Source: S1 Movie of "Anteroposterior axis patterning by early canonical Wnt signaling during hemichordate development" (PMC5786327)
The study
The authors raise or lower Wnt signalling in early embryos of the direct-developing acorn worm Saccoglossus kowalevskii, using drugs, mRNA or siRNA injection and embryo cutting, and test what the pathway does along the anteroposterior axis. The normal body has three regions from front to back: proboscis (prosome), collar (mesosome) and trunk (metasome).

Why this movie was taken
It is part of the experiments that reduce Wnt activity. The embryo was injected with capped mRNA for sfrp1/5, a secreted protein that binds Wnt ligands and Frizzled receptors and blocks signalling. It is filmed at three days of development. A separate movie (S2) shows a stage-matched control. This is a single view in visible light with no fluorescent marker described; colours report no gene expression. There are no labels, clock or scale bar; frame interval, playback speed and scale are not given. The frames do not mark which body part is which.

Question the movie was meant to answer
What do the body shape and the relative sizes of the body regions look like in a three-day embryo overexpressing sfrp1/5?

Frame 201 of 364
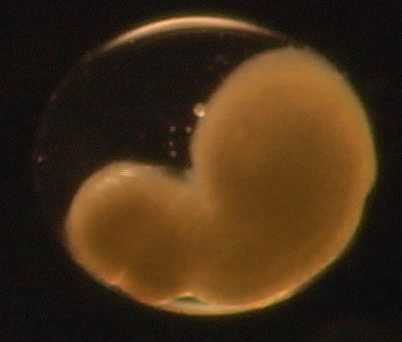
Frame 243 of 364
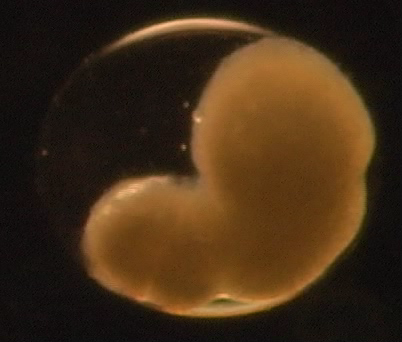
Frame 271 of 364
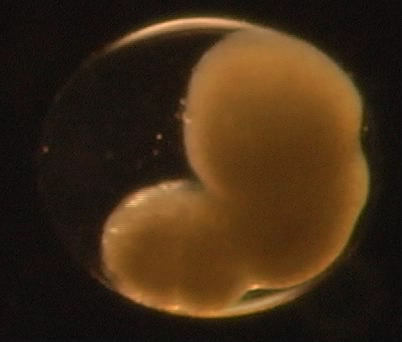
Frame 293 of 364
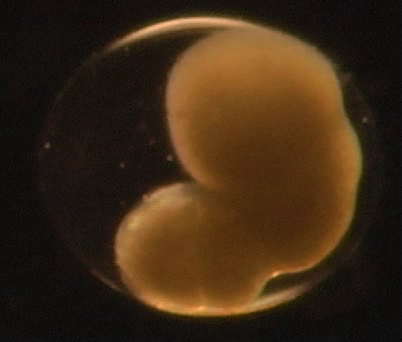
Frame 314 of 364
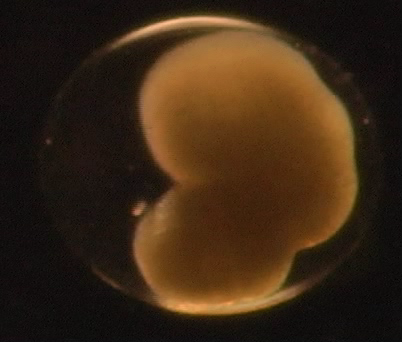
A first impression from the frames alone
Bulge between dent and notch makes the body look three-part and could be a displaced or enlarged collar. Frames: the dent rolls into profile on the outer flank and is clearest at about 249-301. With the underside notch it bounds a rounded bulge, so the body briefly shows tip lobe, bulge and small lobe. The dent travels with the tissue, then flattens as the embryo turns. Knowledge: low Wnt is expected to enlarge anterior territory, and the normal body has three regions. Inference: the large lobe may hold proboscis plus an enlarged, poorly bounded middle region, not proboscis alone. A compression fold on one flank is also possible, because no matching groove is seen on the cleft side. This matters because the apparent two-thirds proboscis depends on where its rear boundary lies.

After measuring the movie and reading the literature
Shallow one-sided dent on the enlarged lobe
In one Wnt-blocked acorn worm embryo, one flank of the large lobe really has a shallow dent, but nothing in the film shows it to be a body-region boundary, and the bulge behind it is more likely part of the enlarged proboscis than a displaced collar.

What the bulge is cannot be tested in this film: there is no marker, one view, and one treated embryo. What can be tested is whether the dent is real and whether it behaves like the grooves that divide an acorn worm into proboscis, collar and trunk.

It is real. It was deeper than 3 px in 23 of 23 sampled frames between 241 and 285, against a baseline of 0.67 +/- 0.17 px. It passes baseline at frame 187, peaks near 5.8 px (about 3% of lobe width), and is back within it by frame 342. It moves with the tissue: its distance to the deep underside notch changes by about a tenth while the joining line turns nearly 40 degrees. It is no envelope imprint, since it persists facing open fluid.

Is it a region boundary? In this species the proboscis-collar boundary starts as a circular groove (PMC4081662), and the control shows grooves on both flanks with lines across the body. The treated embryo's dent has no such line, and no partner on the cleft flank once attached particles have drifted off (frames 285 and 289). With particles present, the same measure did exceed 3 px in 6 of 23 frames, so one-sidedness rests on the clean frames and on eye. A line-contrast test is only weakly on my side: the dent beat plain flank in 4 of 10 frames, the two underside grooves in 10 and 9 of 10, but the deep notch scored barely above the dent. A faint encircling groove is not excluded.

Those two underside grooves also matter because they mark off a middle segment elsewhere. I infer that the deep notch with the cleft is the rear of the proboscis and that the collar lies in the segment behind it. The segment is longer than the control collar in pixels, with unknown scales, so it may include trunk.

The source paper reports an enlarged proboscis with reduced collar and trunk. Its Fig 10iB shows a similar notch and bulge, six3-stained on both sides, undiscussed. That suits a fold in proboscis tissue, but control six3 reaches just behind the proboscis, so a merged proboscis base or anterior collar also fits.

Verdict: one embryo with a real, shallow dent, most likely a fold of the enlarged proboscis (about 60%); merged or enlarged collar about 25%. The cause of the fold is untested. Freeing siblings from the envelope and staining six3, barH and en would decide. The paper's conclusion is not changed.

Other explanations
1) Displaced or enlarged collar, or proboscis base/anterior collar merged into the large lobe: about 25%. For: Fig 10iB (sfrp1/5, 72 h) shows a similar notch on one flank with a six3-stained bulge behind; control six3 reaches just behind the proboscis; Fig 11 groups six3 with a territory covering proboscis and collar; the line test leaves room. Against: no counterpart groove, no line across the body, another segment already lies behind n2; n2-to-dent is 174-196 px.
2) Short-lived muscle contraction or buckling: about 10%. For: grows and fades with turning. Against: depth is steady over frames 243-281 and a slight hollow sits on that flank from frame 125, though at 0.37 px then it is within baseline. Not separable here from a fold that merely rolls into view.
3) Envelope imprint or edge artefact: about 5%. Against: the dent persists where the flank faces fluid, from frame 271. A true artefact of this sort occurs at frames 25-50 near (280,274), from envelope glare, at another place.

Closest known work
Nearest: PMC5786327 (source, opened): same treatment and age, enlarged proboscis, reduced collar and trunk, and in Fig 10iB a comparable undiscussed flank notch within six3 stain. Left as new: only that a live embryo shows a shallow dent moving with the tissue.
PMC4081662 (opened by passages): in normal S. kowalevskii the proboscis-collar boundary is a circular groove that deepens; differs in being untreated, and no encircling course is seen for this dent.
PMC5778778 and PMC6457572 (not opened, abstract openings only): Wnt and anterior ectoderm in sea urchin and ascidian; no body-region grooves.

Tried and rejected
Whole-outline hull depth: jumped between dent, envelope glare and deep notch. Threshold 0.55 on the outer flank: fails from frame 229. Values at frames 353 and 364 are not the dent. First line-contrast score: inflated by bright edges on the cleft flank and control proboscis; repeated on the outer flank with more positions, still weak. Cleft-flank depth with particles attached: replaced by particle-free frames. Outline segmentation fails after about frame 330 because the small lobe darkens. Control outline: one marked concavity near the lower proboscis in each frame is where the body meets envelope glare. Six searches found no report of this dent or of an enlarged collar under low Wnt in this animal.

